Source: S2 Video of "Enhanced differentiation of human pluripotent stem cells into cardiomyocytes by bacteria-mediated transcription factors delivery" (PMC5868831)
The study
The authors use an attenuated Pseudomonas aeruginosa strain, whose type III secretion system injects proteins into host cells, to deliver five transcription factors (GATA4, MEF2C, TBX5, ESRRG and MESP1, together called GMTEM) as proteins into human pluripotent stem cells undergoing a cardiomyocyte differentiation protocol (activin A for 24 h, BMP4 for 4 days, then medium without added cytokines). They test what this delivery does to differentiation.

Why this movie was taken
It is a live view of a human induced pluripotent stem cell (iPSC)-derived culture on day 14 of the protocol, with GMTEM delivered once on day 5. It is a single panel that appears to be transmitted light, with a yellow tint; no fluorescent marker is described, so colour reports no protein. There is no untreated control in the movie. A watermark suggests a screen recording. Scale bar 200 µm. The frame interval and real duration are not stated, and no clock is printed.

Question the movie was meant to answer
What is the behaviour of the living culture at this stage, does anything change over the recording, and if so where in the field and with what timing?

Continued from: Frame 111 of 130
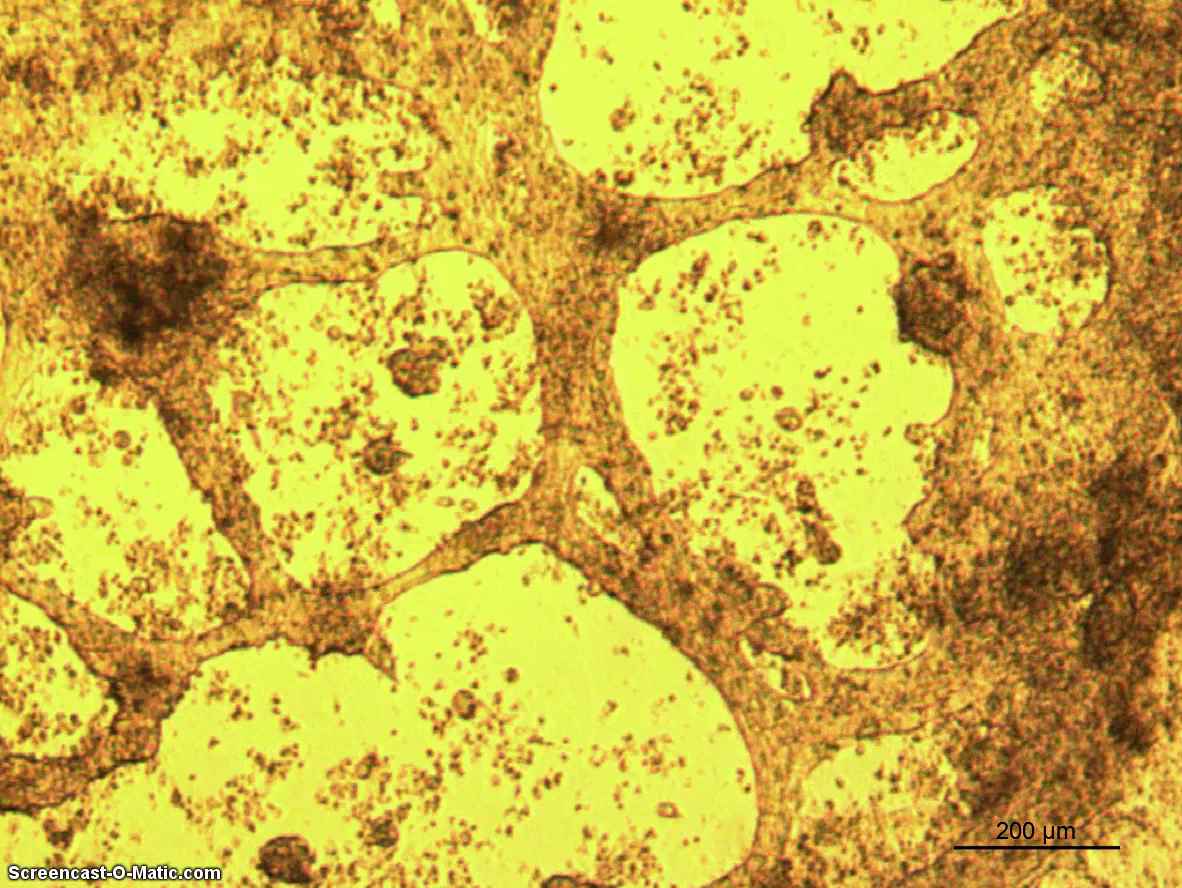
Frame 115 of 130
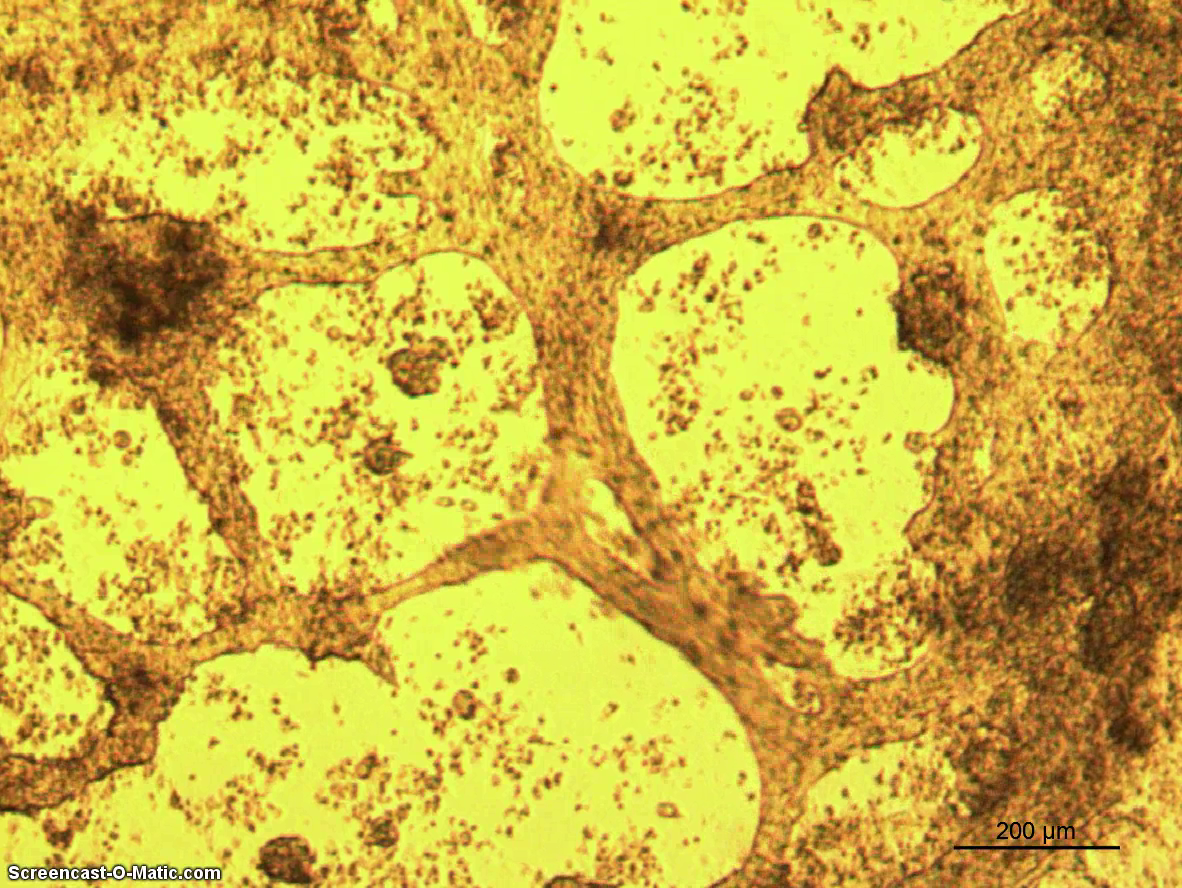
The tissue contracts a fifth time, earlier than the frame 123 I projected. The central junction drifts some 10 µm downward through frame 114 without settling into a pause, then jerks right and down at frame 115, about 20-25 µm overall. Smearing across the junction and diagonal strand fits rapid calcium-triggered shortening still under way, though blended video frames may add to it. The strand above becomes streaked under stretch. Loose clumps and the far-left mound stay put.

Onset intervals now run roughly 30, 20, 30 and 22 frames, so the short interval no longer looks like one stray early beat. In both short intervals the pull interrupts the return drift, whereas the long ones include a still phase. Alternation could reflect two competing pacemakers or beat-dependent recovery of excitability, but four intervals and uncertain frame timing cannot establish it.

The oval opening's lower margin descends about 10 µm toward the lower-right sheet, but the debris pocket's lower lip ends about 10 µm lower instead of rising. The sheet is therefore not yet converging cleanly on its dense core; the unfinished downward drift there may overlap the new pull.

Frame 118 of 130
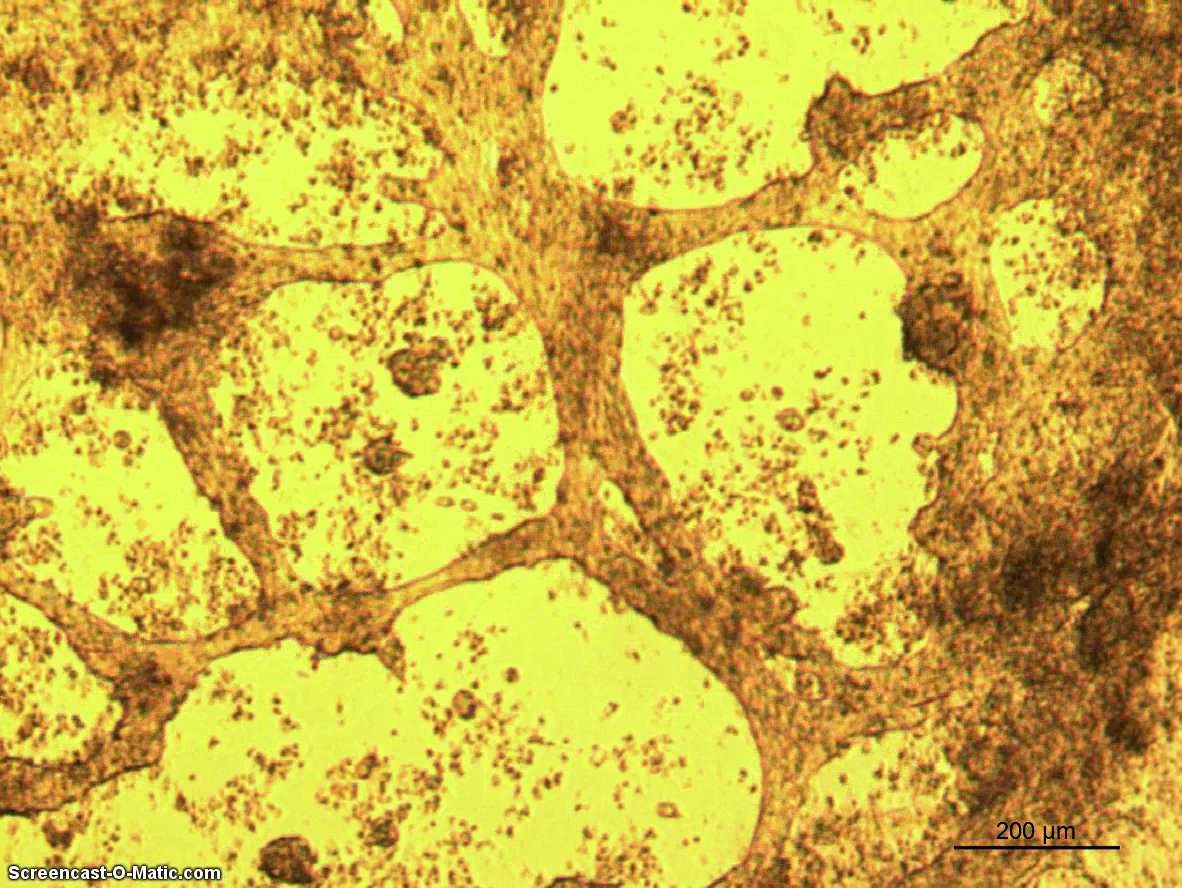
The tissue reaches the peak of its fifth contraction and the pull spreads outward in sequence. The central junction finishes its jerk at frame 116, about 25 µm farther right and down, and by frame 118 it has risen by about as much as it had just dropped, while staying displaced to the right; loose clumps hold still. The upper bridges and small mound keep descending, 10-15 µm in all, to a peak at frame 117, and the lower-left strands move about 20 µm toward the junction, mostly in frames 117-118. That order recalls the fourth beat and fits spreading excitation, though viscoelastic lag is not excluded.

The debris pocket's lower lip now rises about 15 µm, so the lower-right sheet does converge on its core, slightly late, resolving my frame 115 doubt.

The junction travels about 45 µm from its recoiled extreme, as in the third beat, yet it stops close to where every earlier pull ended. The larger travel after a short wait therefore reflects a starting point that had not drifted back, not a stronger contraction. Similar end positions suggest that much the same cells shorten by much the same amount each time.

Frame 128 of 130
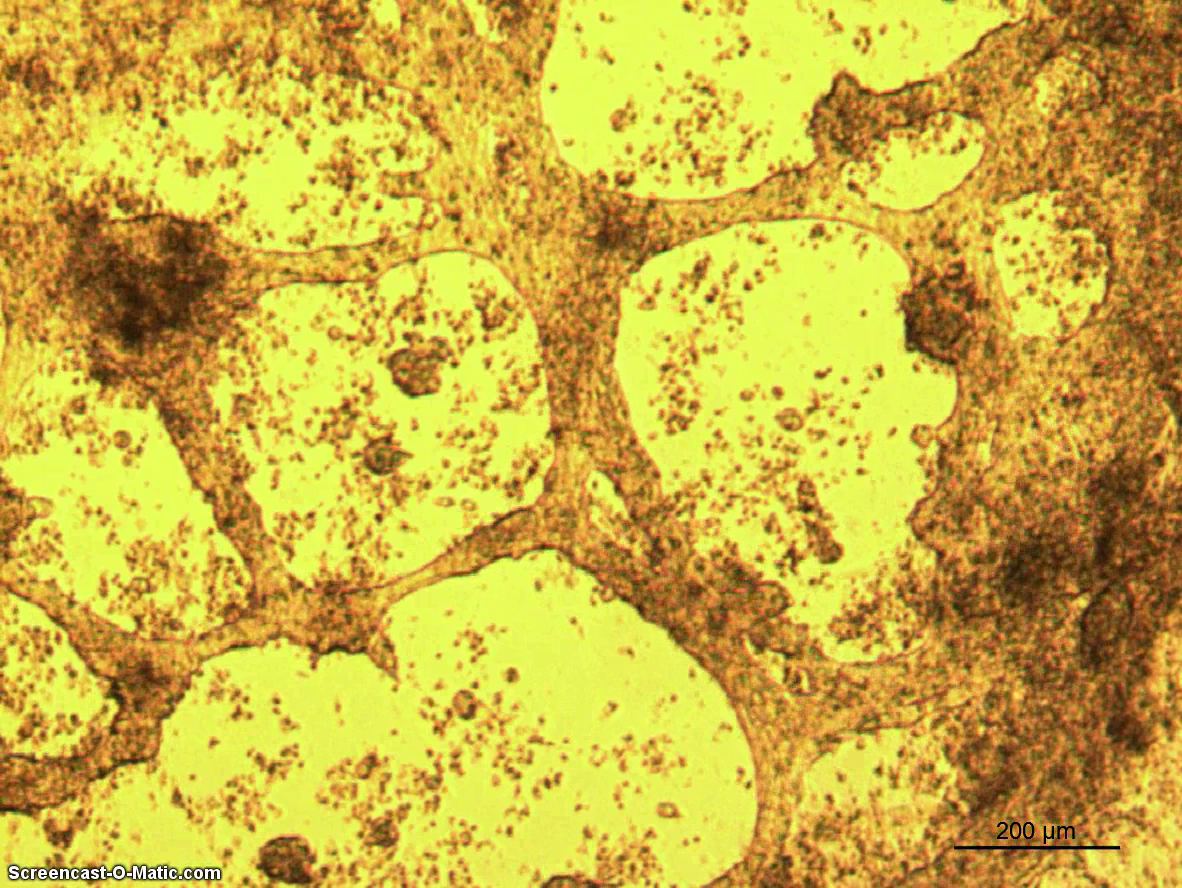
The tissue relaxes from its fifth contraction, again fast at first and slow afterward, as expected when calcium is cleared, cross-bridges detach and stretched strands recoil. The central junction returns about 15-20 µm up and left, mostly by frame 120, then creeps; the upper bridges rise 10-15 µm over the same early frames. The far-left mound is drawn in until frame 119, and then it and the lower-left strands slip back, the strands by about 10 µm. Loose clumps stay put.

The delayed spread of the lower-right sheet begins at the end of the interval. After a still phase to about frame 125, the small mound rises some 5 µm and the protruding edge starts to move outward, mostly in the step to frame 128, while gaps along the diagonal strand open. The debris pocket's lower lip has not yet dropped. This start, 11-13 frames after onset, fits the earlier beats.

Five similar pull-and-release cycles, with uneven intervals and no clear fading, make spontaneous cardiomyocyte beating the best explanation. The movie cannot show whether GMTEM delivery caused or improved it, because there is no untreated culture or cardiac marker.

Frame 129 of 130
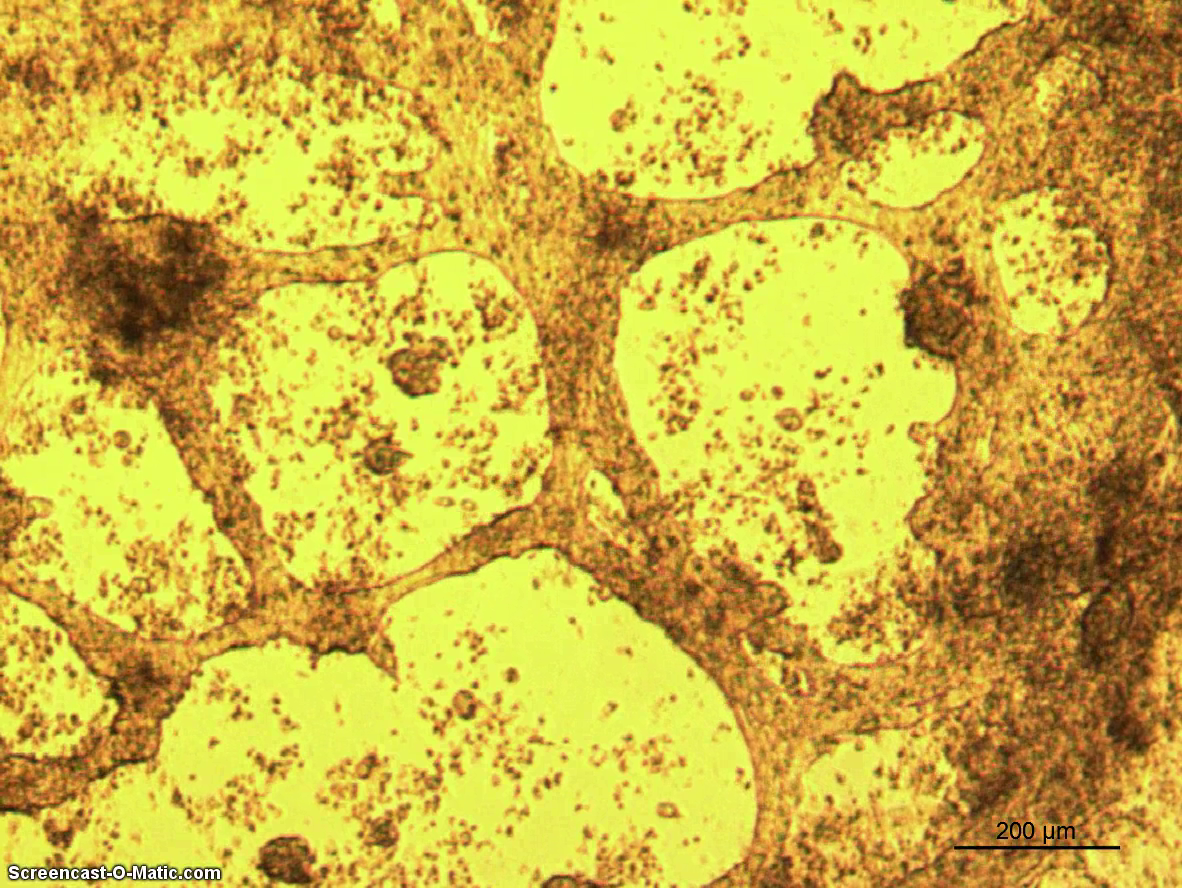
The lower-right sheet continues its delayed spread, the second stage of relaxation that started just before frame 128. In one step its small mound rises about 5 µm, the lower margin of the opening to the mound's right rises about 3 µm, and the protruding edge moves 2-4 µm farther outward. Small gaps at the sheet's near end shift a few micrometres toward the junction, and the central junction itself recoils 2-3 µm up and left. The loose clumps and far-left mound show no clear change.

The sheet's dense core hardly moves, so its upper and left margins are drawing away from it, which fits tissue relengthening better than drift of the dish. The debris pocket's lower lip shifts by 1 µm or less, so this frame gives no clear opposite movement on the far side of the core, and a weak pull from above could add to the rise. Cells there are probably releasing residual tension, perhaps because calcium is cleared late.

The step comes about 14 frames after the fifth onset, within the same window as the earlier spreads, strengthening the idea that each contraction times its own late relaxation. With one frame left, the full spread and any sixth beat will probably go unrecorded.

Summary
By day 14, these iPSC-derived cells form a connected network of strands and dense mounds around cleared openings, and the network contracts repeatedly (frames 1-129). Abrupt pulls begin near frames 12, 42-43, 63-64, 93 and 115. Each draws the central junction toward the lower-right sheet to nearly the same end position, stretching the strand above it, while loose cells stay put. Release starts within one or two frames. A later spread of the lower-right sheet completes it, starting 10-12 frames after onset (frames 23-29, 53-60, 75-80, 104-110, and from 126). The junction then reverses and drifts back down and right (frames 32-38, 84-89, 113-114).

In cardiomyocytes generally, excitation admits calcium, myosin pulls on actin, and calcium removal allows relaxation. The quick, reversible pulls fit that mechanism, with the lower-right sheet and the adjoining diagonal strand probably the main force source and the other strands transmitting the pull. Neither calcium nor voltage was recorded. The beats do not fade, and the tissue keeps its overall arrangement.

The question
The movie clearly shows that the living culture contracts spontaneously and repeatedly, with no stimulus described. Frames 13, 44, 65, 94 and 116 show the pulls near their peaks; 31, 62, 83 and 112 show the extremes of recoil. Motion is largest at the central junction and diagonal strand, reaches the upper bridges and lower-left strands by about 15 µm or more, and is slight at the far-left mound (under 10 µm). Onset intervals are about 30, 21, 29 and 22 frames, so beating recurs unevenly; its rate in seconds is unknown.

The answer is partial. Cardiomyocyte identity is strongly suggested but not proved without a marker, electrical coupling is not separated from mechanical pulling, and any effect of GMTEM cannot be judged without an untreated control.

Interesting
First, relaxation has two stages: after the network's first recoil and a near-still phase, the lower-right sheet spreads from 10-12 frames after onset, whatever the preceding interval. Fast and slow relaxation phases have been measured in other hiPSC-cardiomyocyte sheets and tentatively assigned to calcium uptake by SERCA and extrusion by the sodium-calcium exchanger (PMC7511828). That could apply here, as could viscoelastic recoil or a pull from tissue above. I am fairly sure of the pattern, unsure of the cause. Calcium imaging with motion tracking, with and without partial SERCA inhibition, would test it.

Second, intervals alternate long and short, yet every pull ends in nearly the same place. The junction travels about 45 µm after short waits and 26 µm after the second and fourth beats' longer ones because an early pull interrupts the return drift, so larger travel does not mean a stronger beat. A hESC-derived culture from the same study, recorded with the same software, beats evenly about every 25 frames, which makes a recording fault less likely but does not exclude it. Competing pacemakers or beat-dependent recovery are possible. Confidence in alternation is low with four intervals; longer recordings with true timestamps and voltage mapping would test it.

Third, the order is similar in all five beats: the junction peaks first, the upper bridges and small mound about one frame later, and the far-left mound two or three frames later. Conduction of about 0.2 m/s, measured in older hiPSC-cardiomyocyte sheets (PMC7511828), would cross this 1.4 mm field in under 10 ms, so unless frames are only milliseconds apart the lag needs much slower conduction or delayed elastic drag. The lag is fairly certain, its cause open. Voltage imaging before and after blocking contraction with blebbistatin, or cutting a strand, would help separate them.

